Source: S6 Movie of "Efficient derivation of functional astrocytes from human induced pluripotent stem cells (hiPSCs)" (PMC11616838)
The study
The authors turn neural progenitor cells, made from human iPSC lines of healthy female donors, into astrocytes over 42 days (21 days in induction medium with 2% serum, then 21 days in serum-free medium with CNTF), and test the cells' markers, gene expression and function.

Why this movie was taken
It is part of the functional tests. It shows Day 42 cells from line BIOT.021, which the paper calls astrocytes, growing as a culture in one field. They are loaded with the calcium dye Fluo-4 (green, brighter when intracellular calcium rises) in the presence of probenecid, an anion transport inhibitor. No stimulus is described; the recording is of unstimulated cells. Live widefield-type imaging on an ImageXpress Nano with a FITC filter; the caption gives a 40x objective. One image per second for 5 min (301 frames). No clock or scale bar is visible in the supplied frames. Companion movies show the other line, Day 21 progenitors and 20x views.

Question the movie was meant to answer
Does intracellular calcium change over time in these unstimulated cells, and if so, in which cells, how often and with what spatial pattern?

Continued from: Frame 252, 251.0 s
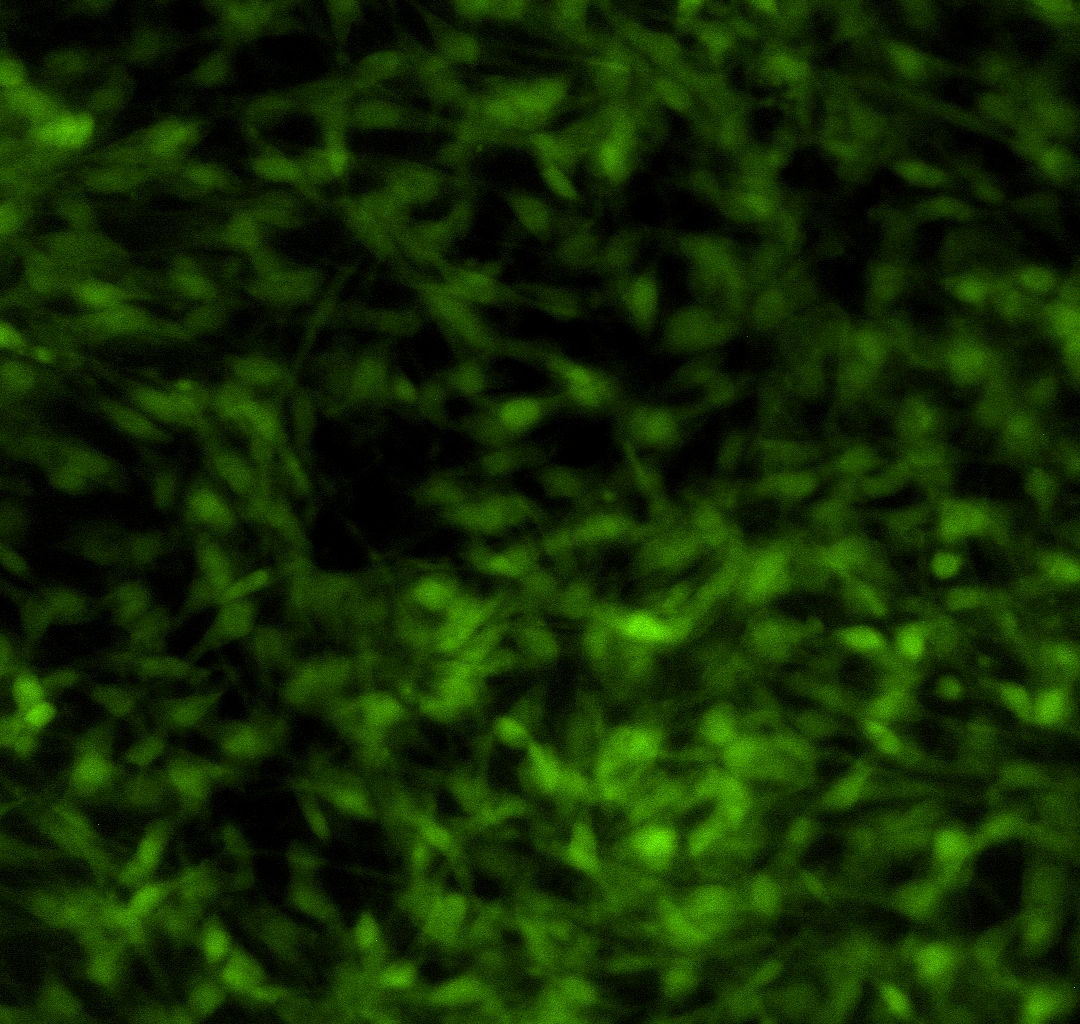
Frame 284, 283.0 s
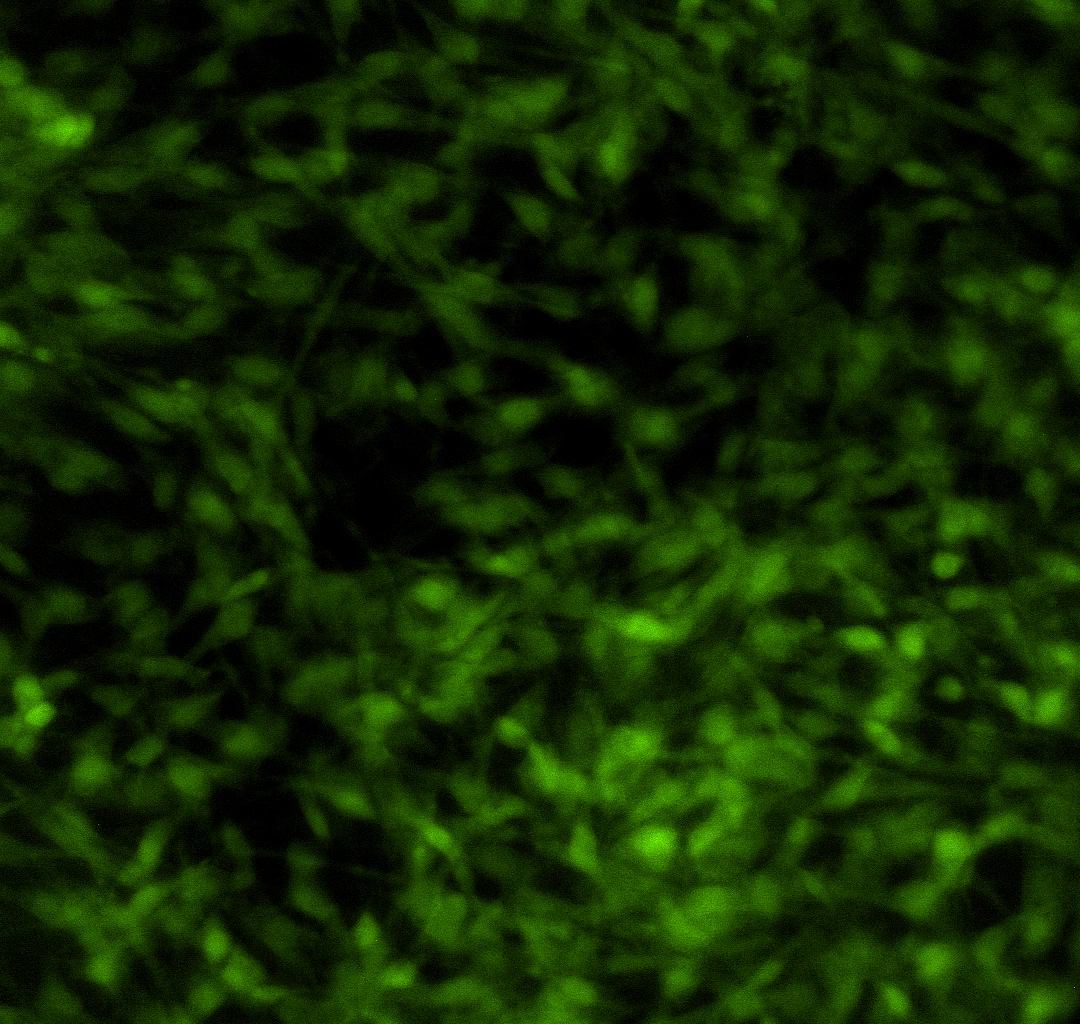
Calcium clearance dominates still more strongly: many somata lose over 10% of their signal in these 32 s, and only a couple gain that much. A spindle-shaped soma just above the right side of the bright cluster, indistinct at 251 s, climbs from about 255 s, is plain by 272-278 s and remains so at 283 s. It had brightened once before, near 147 s, so this is probably a repeat. Farther left and lower, an elongated soma brightens more weakly. No front joins these rises, so local IP3-driven ER release is likelier than a spreading wave, though calcium entry is possible.

Meanwhile, the elongated soma raised at 251 s on the right of the upper culture fades, as does a rounded soma to the right of the central dark gap. The elongated soma left of the bright flatter cells returns close to baseline after its second event, and the bright flatter cells dim further. Removal by SERCA and plasma-membrane pumps fits these losses. Some shared dimming may be bleaching, but the median soma is still about 17% above its starting signal, so much of the decline is the broad elevation receding. The low, rounded soma in the cluster continues to fall slowly from its peak near 210 s.

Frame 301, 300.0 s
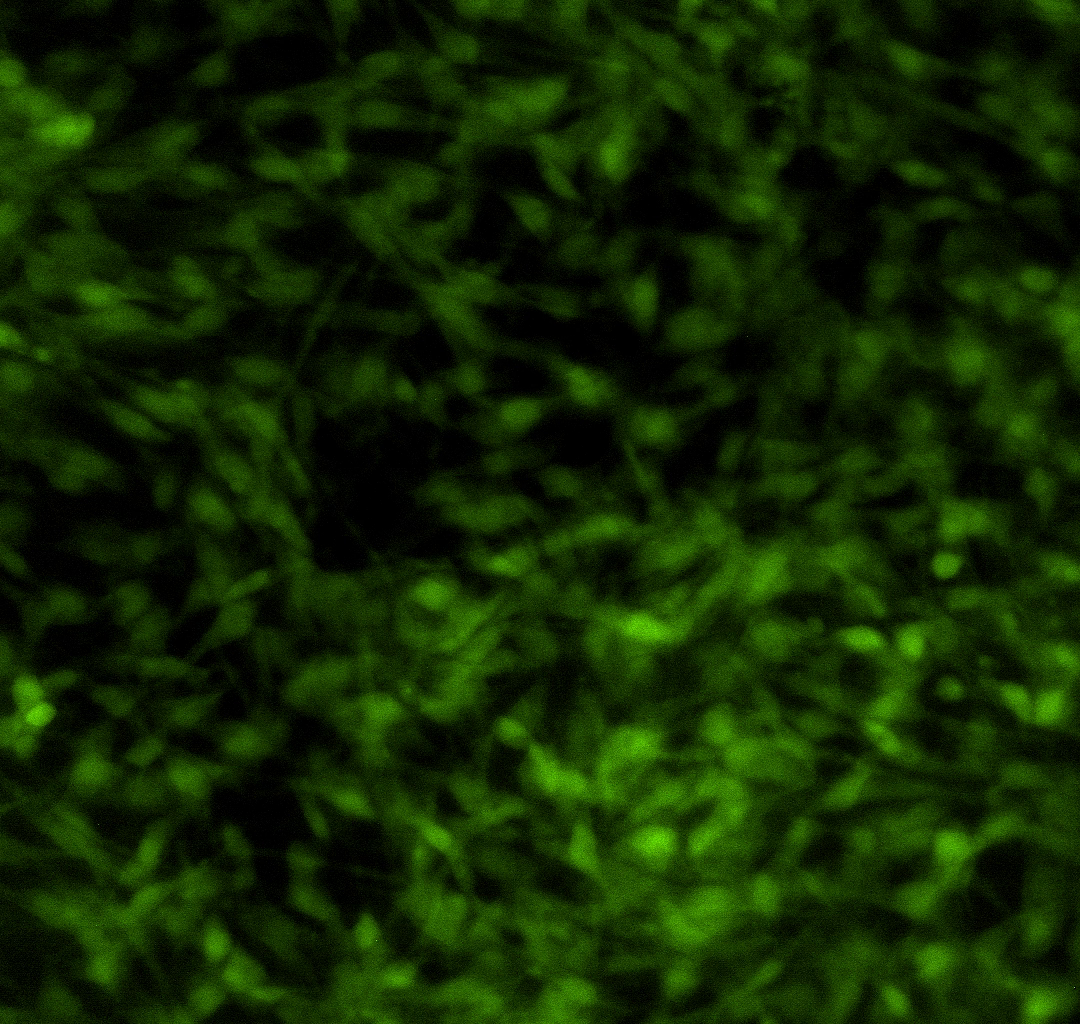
Calcium continues to settle as the recording ends, with only a few cells changing clearly. The spindle-shaped soma just above the right side of the bright cluster, which peaked near 279 s, fades after about 286 s and is hard to separate from its neighbours by 300 s. Its event is about 30 s wide at half height and fits brief IP3-driven release or entry followed by clearance through SERCA and plasma-membrane pumps. The small rounded cell below the cluster rises again, a third time after its peaks near 90 and 215 s, and a soma at the lower edge brightens, so activity has not stopped.

Over five minutes calcium changes without stimulus in most cells. A broad elevation grew to about 45% above the starting signal by 125-140 s, then receded; the median soma is still about 14% higher than at 0 s. Sharper transients of roughly 20-60 s arose on top of it in scattered cells, mostly at different times, and several cells repeated after about 80-125 s. No sharp front was resolved, although neighbouring cells sometimes rose in sequence. All this is compatible with astrocytes but does not by itself prove identity.

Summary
These crowded iPSC-derived cells change their cytosolic calcium without added stimulus on two time scales. Most cells share a slow elevation: the median soma gains about 45% Fluo-4 by 125-140 s, then falls to about 14% above its start by 300 s. On top of it, scattered cells fire sharper, reversible transients. One small elongated soma rose about fourfold to a peak near 60 s and took over 50 s to pass half recovery. Others, near 122, 147 and 187 s, were about 16-22 s wide at half height. An oval soma beside the central dark gap peaked near 183 s and lasted about 37 s.

Such rises are probably IP3-driven ER release, the main source in brain astrocytes (PMC12293227), ended by SERCA and plasma-membrane pumps, but calcium entry fits too because no pathway was blocked. Neighbours often changed in opposite directions, so lamp drift or bleaching cannot explain the events, although either may contribute to the shared trend.

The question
Yes, intracellular calcium changes without stimulus, in nearly all cells slowly and in a minority sharply. Some cells clearly repeat: the elongated soma left of the bright flatter cells at 122 and 234 s, a crescent-shaped soma at 108 and 187 s, the small elongated soma at 60 and 176 s, and the upper right flatter cells at 31, 127 and 232 s. Intervals of about 80-125 s allow only two or three events in five minutes, so a reliable rate per cell is not possible. Sharp events were mostly asynchronous. The slow elevation tended to start at the upper right: somata there reached half of their rise near 60 s, the farthest ones near 105 s. That is a ragged regional progression with much scatter, not a clean front. Local sequences, as in the upper right flatter cells, could be spread between neighbours or within one cell. The paper titles its companion movies "calcium waves"; this field does not resolve one clearly. It also cannot establish that the active cells are astrocytes.

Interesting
1. The slow elevation peaks and recedes here, whereas companion fields of the other line at 40x and of this line at 20x only drift upward by about 20-25%. A response to handling or released ATP is possible; iPSC-derived astrocytes given ATP peak in about 0.5-1 min and recover by about 5 min (PMC10955154), faster than here. Cells differ in size and timing, so a single lamp change is unlikely, but focus or lamp drift may add to it. Confidence in the rise is high, in its cause low. A calcium-insensitive co-dye and apyrase would test it.

2. Two compact, round cells near the right side lose Fluo-4. The lower one rises to 25 s, then falls smoothly to about half of its starting level. The upper one is steady until about 96 s, then drops by a third within 20 s and by half by 165 s. Dye leaking from dying cells is likely for both, since they end well below their starting signal, but calcium recovery may contribute. A viability dye would separate them.

3. The low, rounded soma in the bright cluster climbs from about 174 s, peaks near 210 s and falls only partly by 300 s. This is a slow transient out of step with the declining culture, perhaps sustained entry or weak clearance. Confidence is moderate, since focus could contribute. Calcium-free medium or a store-operated entry blocker would test this.

